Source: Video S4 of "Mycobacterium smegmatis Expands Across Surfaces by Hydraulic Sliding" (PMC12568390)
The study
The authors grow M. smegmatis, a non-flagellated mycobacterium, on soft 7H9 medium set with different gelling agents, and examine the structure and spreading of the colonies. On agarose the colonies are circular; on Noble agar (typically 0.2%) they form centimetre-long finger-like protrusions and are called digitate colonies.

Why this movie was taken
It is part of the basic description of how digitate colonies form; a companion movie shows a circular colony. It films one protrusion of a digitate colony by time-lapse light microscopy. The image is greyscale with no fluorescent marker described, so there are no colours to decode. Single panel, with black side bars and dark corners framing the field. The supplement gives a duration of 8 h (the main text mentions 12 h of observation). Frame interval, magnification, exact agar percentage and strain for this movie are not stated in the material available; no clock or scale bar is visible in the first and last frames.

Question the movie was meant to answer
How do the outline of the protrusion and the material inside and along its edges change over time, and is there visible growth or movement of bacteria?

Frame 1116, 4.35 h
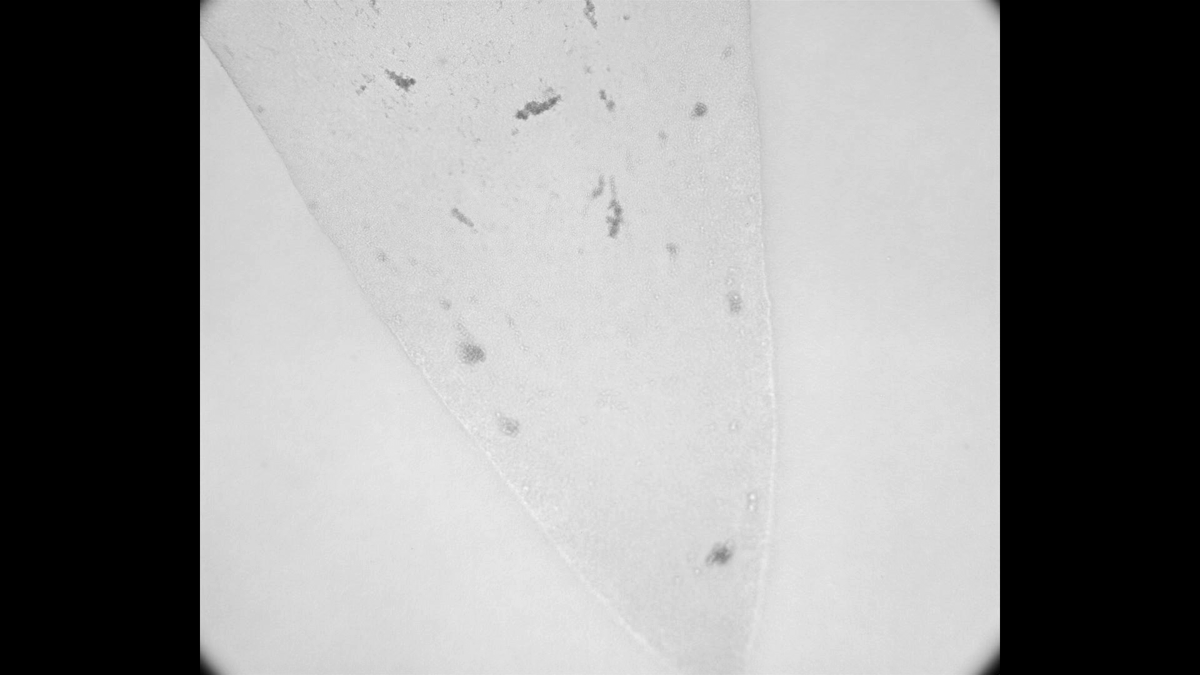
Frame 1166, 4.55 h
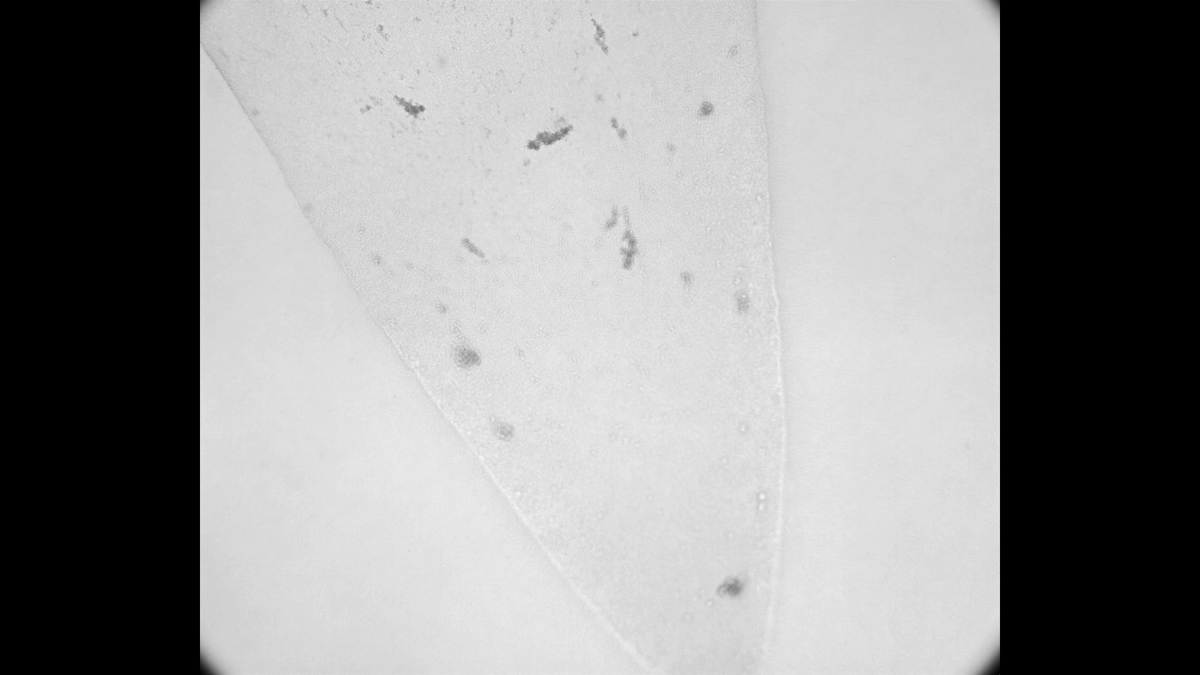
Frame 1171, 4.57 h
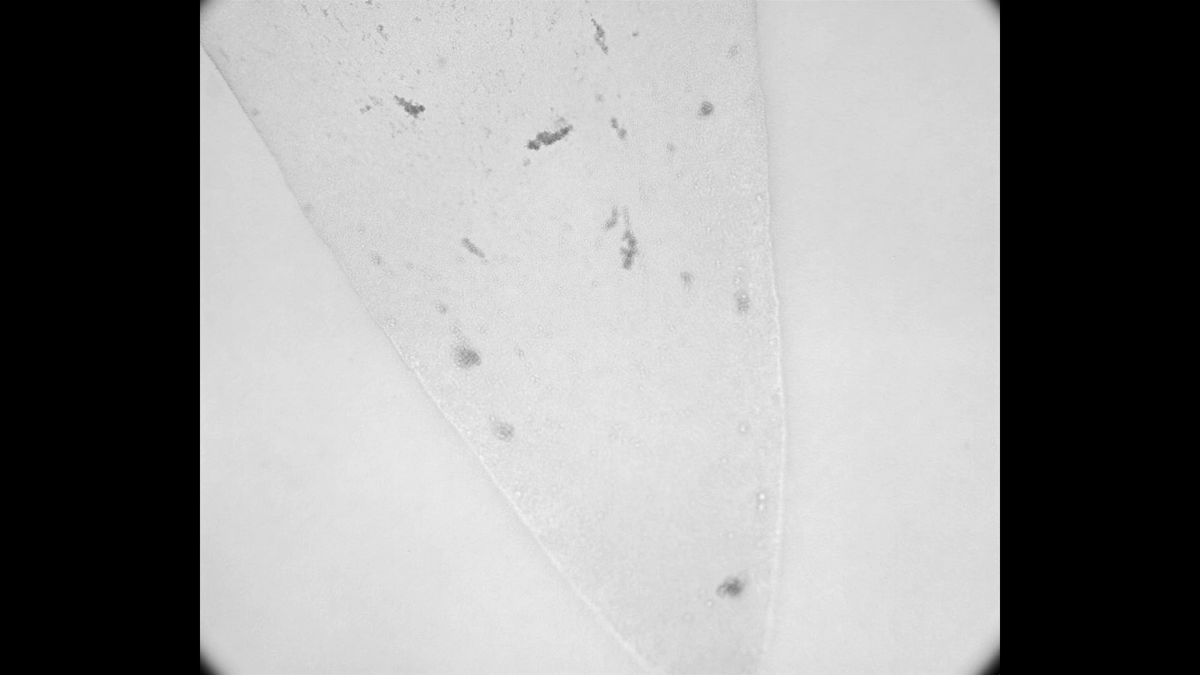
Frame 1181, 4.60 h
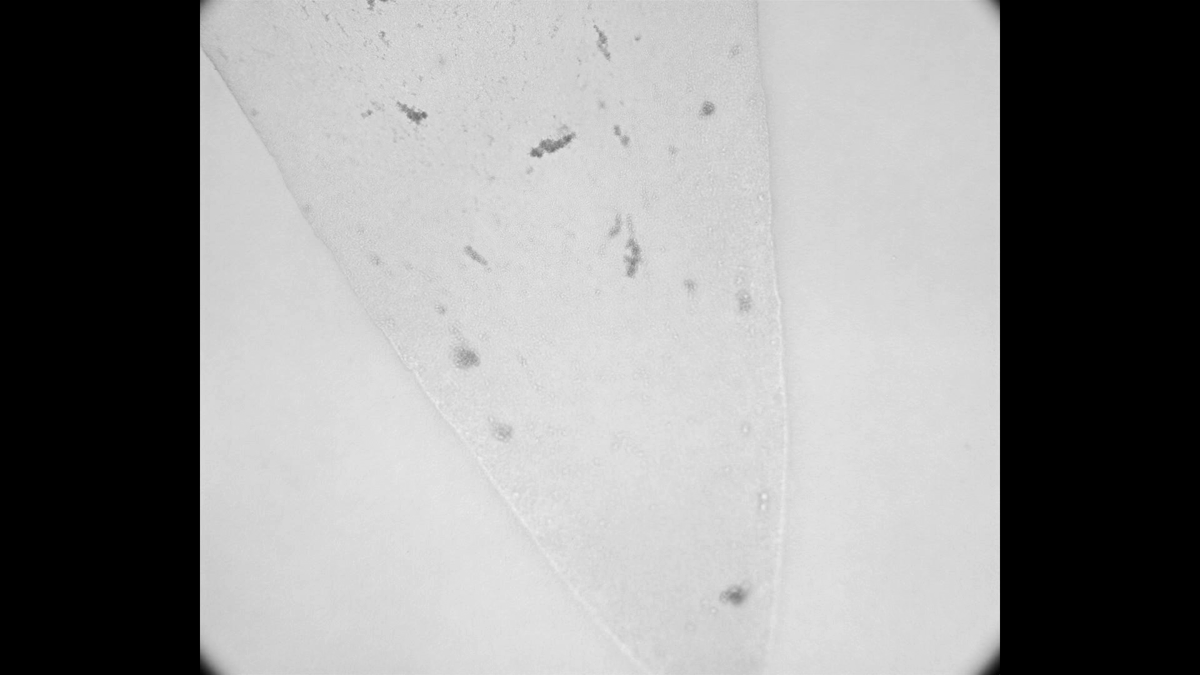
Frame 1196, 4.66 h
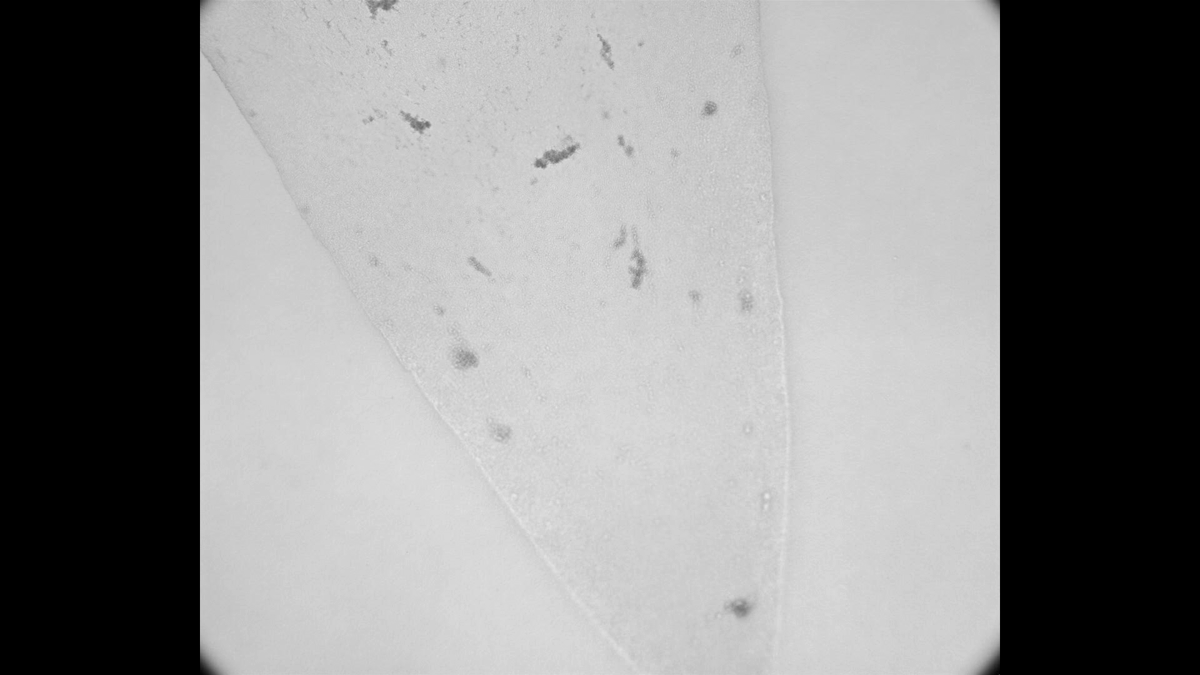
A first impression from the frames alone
Sidewall outward creep slows with time since the tip passed, possibly on one common curve. Seen: captured clumps keep moving outward but slow down. The upstream dark clump drops from about 15 to under 10 contact-sheet pixels per hour between 3.2 and 8 h. At any one time, clumps nearer the front move outward faster than older ones farther back. When I roughly align each clump by the time the tip passed its level (extrapolated for the upstream one), the speeds appear to fall on one decaying curve, close to an inverse square root of age. Inference: the wall may set progressively, or widening may follow a diffusion-like law, such as water exchange with the gel or relaxation of pressure, rather than steady growth pressure. Age is confounded with position along a tapering finger, and only a few points support this.

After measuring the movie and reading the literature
Colony finger's side walls slow as they age
In one film of one liquid-filled finger of a mycobacterial colony, both side walls keep sliding outward for hours after the tip has gone by and slow down as they do so, but the film cannot tell whether the age of the wall or simply its distance behind the moving tip sets the speed.

The decisive test for the proposed cause did not succeed: in this film the age of a stretch of wall cannot be separated from its distance behind the tip. Predicting wall speed from either gives practically the same error. Only one finger was filmed, and its tip leaves the field at about 4.1 hours, so much of the reader's window rests on an extrapolated tip.

The observation itself is sound. Slowing was found at 25 of 25 levels on each flank and in 7 of 7 clumps tracked, five on the right and two on the left. The upstream dark clump falls from about 34 to 20 pixels per hour, as the reader estimated. At 19 of 19 moments on each flank, wall nearer the tip moved faster. The flanks move apart, which stage drift cannot produce.

The slowing is not smooth. Right-hand clumps sped up in 7 of 24 successive steps, and both left clumps sped up near 5.4 hours. The two walls and the tip share some fluctuations, from a common fluid drive or from uneven frame timing. Clumps follow the wall only approximately, with gaps widening by 4 to 11 pixels.

Lined up by the time the tip passed, levels agree well: at three hours the finger is 384 to 408 pixels wide. Age orders speed better than clock time or position alone, though small trends with position remain. The inverse-square-root law is not supported: the decline is shallow early and steep late, and an exponential fits at least as well.

The simplest account is geometry. While the tip is visible the finger keeps roughly the same tapered outline, and such a shape gives wall speeds falling on one curve of age. This predicts average speeds to about 15 percent in all eight age bins, but single points correlate only weakly. Setting of the wall, falling pressure and water exchange are untested. Material behind the front of the round colony slows too, at 5 of 5 sites, which speaks against a cause special to finger walls.

The source paper, all six figure files and the supplement text were examined. The paper gives no lateral measurements and describes extension as lengthwise only, while suggesting the agar is pushed aside. What remains new is modest: in this finger, both walls go on moving sideways for hours, ever more slowly. Stalling or puncturing a tip while tracking old walls would separate age from distance.

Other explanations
1. Wall ageing or setting (stiffer, better attached edge). For: age orders speed better than clock or row; paper says edges are denser and more attached. Against: distance does as well; round-colony material slows without such a wall, 5 of 5 sites. No stiffness or puncture test exists. 0.20.
2. Inverse-square-root widening. Against: width exponent 0.66, speed exponent -0.36/-0.40 and not constant, fixed -1/2 fits worse. For: three right clumps taken alone gave -0.46, -0.41, -0.32, which is how the reader came near it. 0.05 for this law; other diffusive laws not excluded.
3. Whole-finger slowing with clock time. For: five right clumps lose speed at similar fractional rates, 0.12-0.18 per h; shared fluctuations; small residual clock term on the right; round colony slows everywhere at once; clock plus row fits as well as age, as it must if tip speed is near constant. Against: at one time, walls differ by position at 19 of 19 times on both flanks. 0.15 as main cause.
4. Tracking, focus, drift or frame-timing artefact. Against: two methods, two flanks moving apart, smooth tracks. Timing could create the shared fluctuations, not the differences between rows at one time. 0.05.

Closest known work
Nearest opened: PMC12568390 (source, opened in full). Same: the movie, fluid-driven fingers, agar pushed aside. Left as new: the measured, slowing sideways movement of both walls in one finger.
PMC12632270 (opened, passages): swashing; fluid enters at the colony front and leaves behind it. Possible analogue of a fast front and slow rear; other organisms, no finger-wall speeds in the passages read.
PMC5569112 (opened, passages): osmotic swelling drives Vibrio cholerae colony expansion; whole-colony diameters, no wall-age relation in the passages read.
PMC10783106 (opened, passages): B. subtilis dendrites advance at constant rate, activity falls from tip to base; no wall speed by age in the passages read.
PMC10327653, PMC4616241, PMC10540860: search listing only, not opened; flagellated swarmers.
Walls slowing behind a steadily moving tapered tip is ordinary interface geometry (established knowledge; no paper opened). The search covered openly licensed titles and abstracts only.

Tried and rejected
First edge tracer locked on dark clumps; replaced and refined. Arrival times from width-squared fits were non-monotonic; replaced by a tip track hand-corrected from automatic detections and frames; tip positions after 4.1 h are extrapolated at 125 px/h. Inverse-square-root law rejected. Separating age from distance through the changing tip speed (about 90-190 px/h) failed: width scatter 0.093 on age, 0.084 on distance, slightly favouring distance. Adding free clock terms to age improved the right flank (0.154 to 0.141) and barely the left (0.197 to 0.193). Round-colony front speed too noisy to test constancy. My first report said clumps keep a fixed gap to the wall and slow steadily; the left clumps and step counts narrowed both.

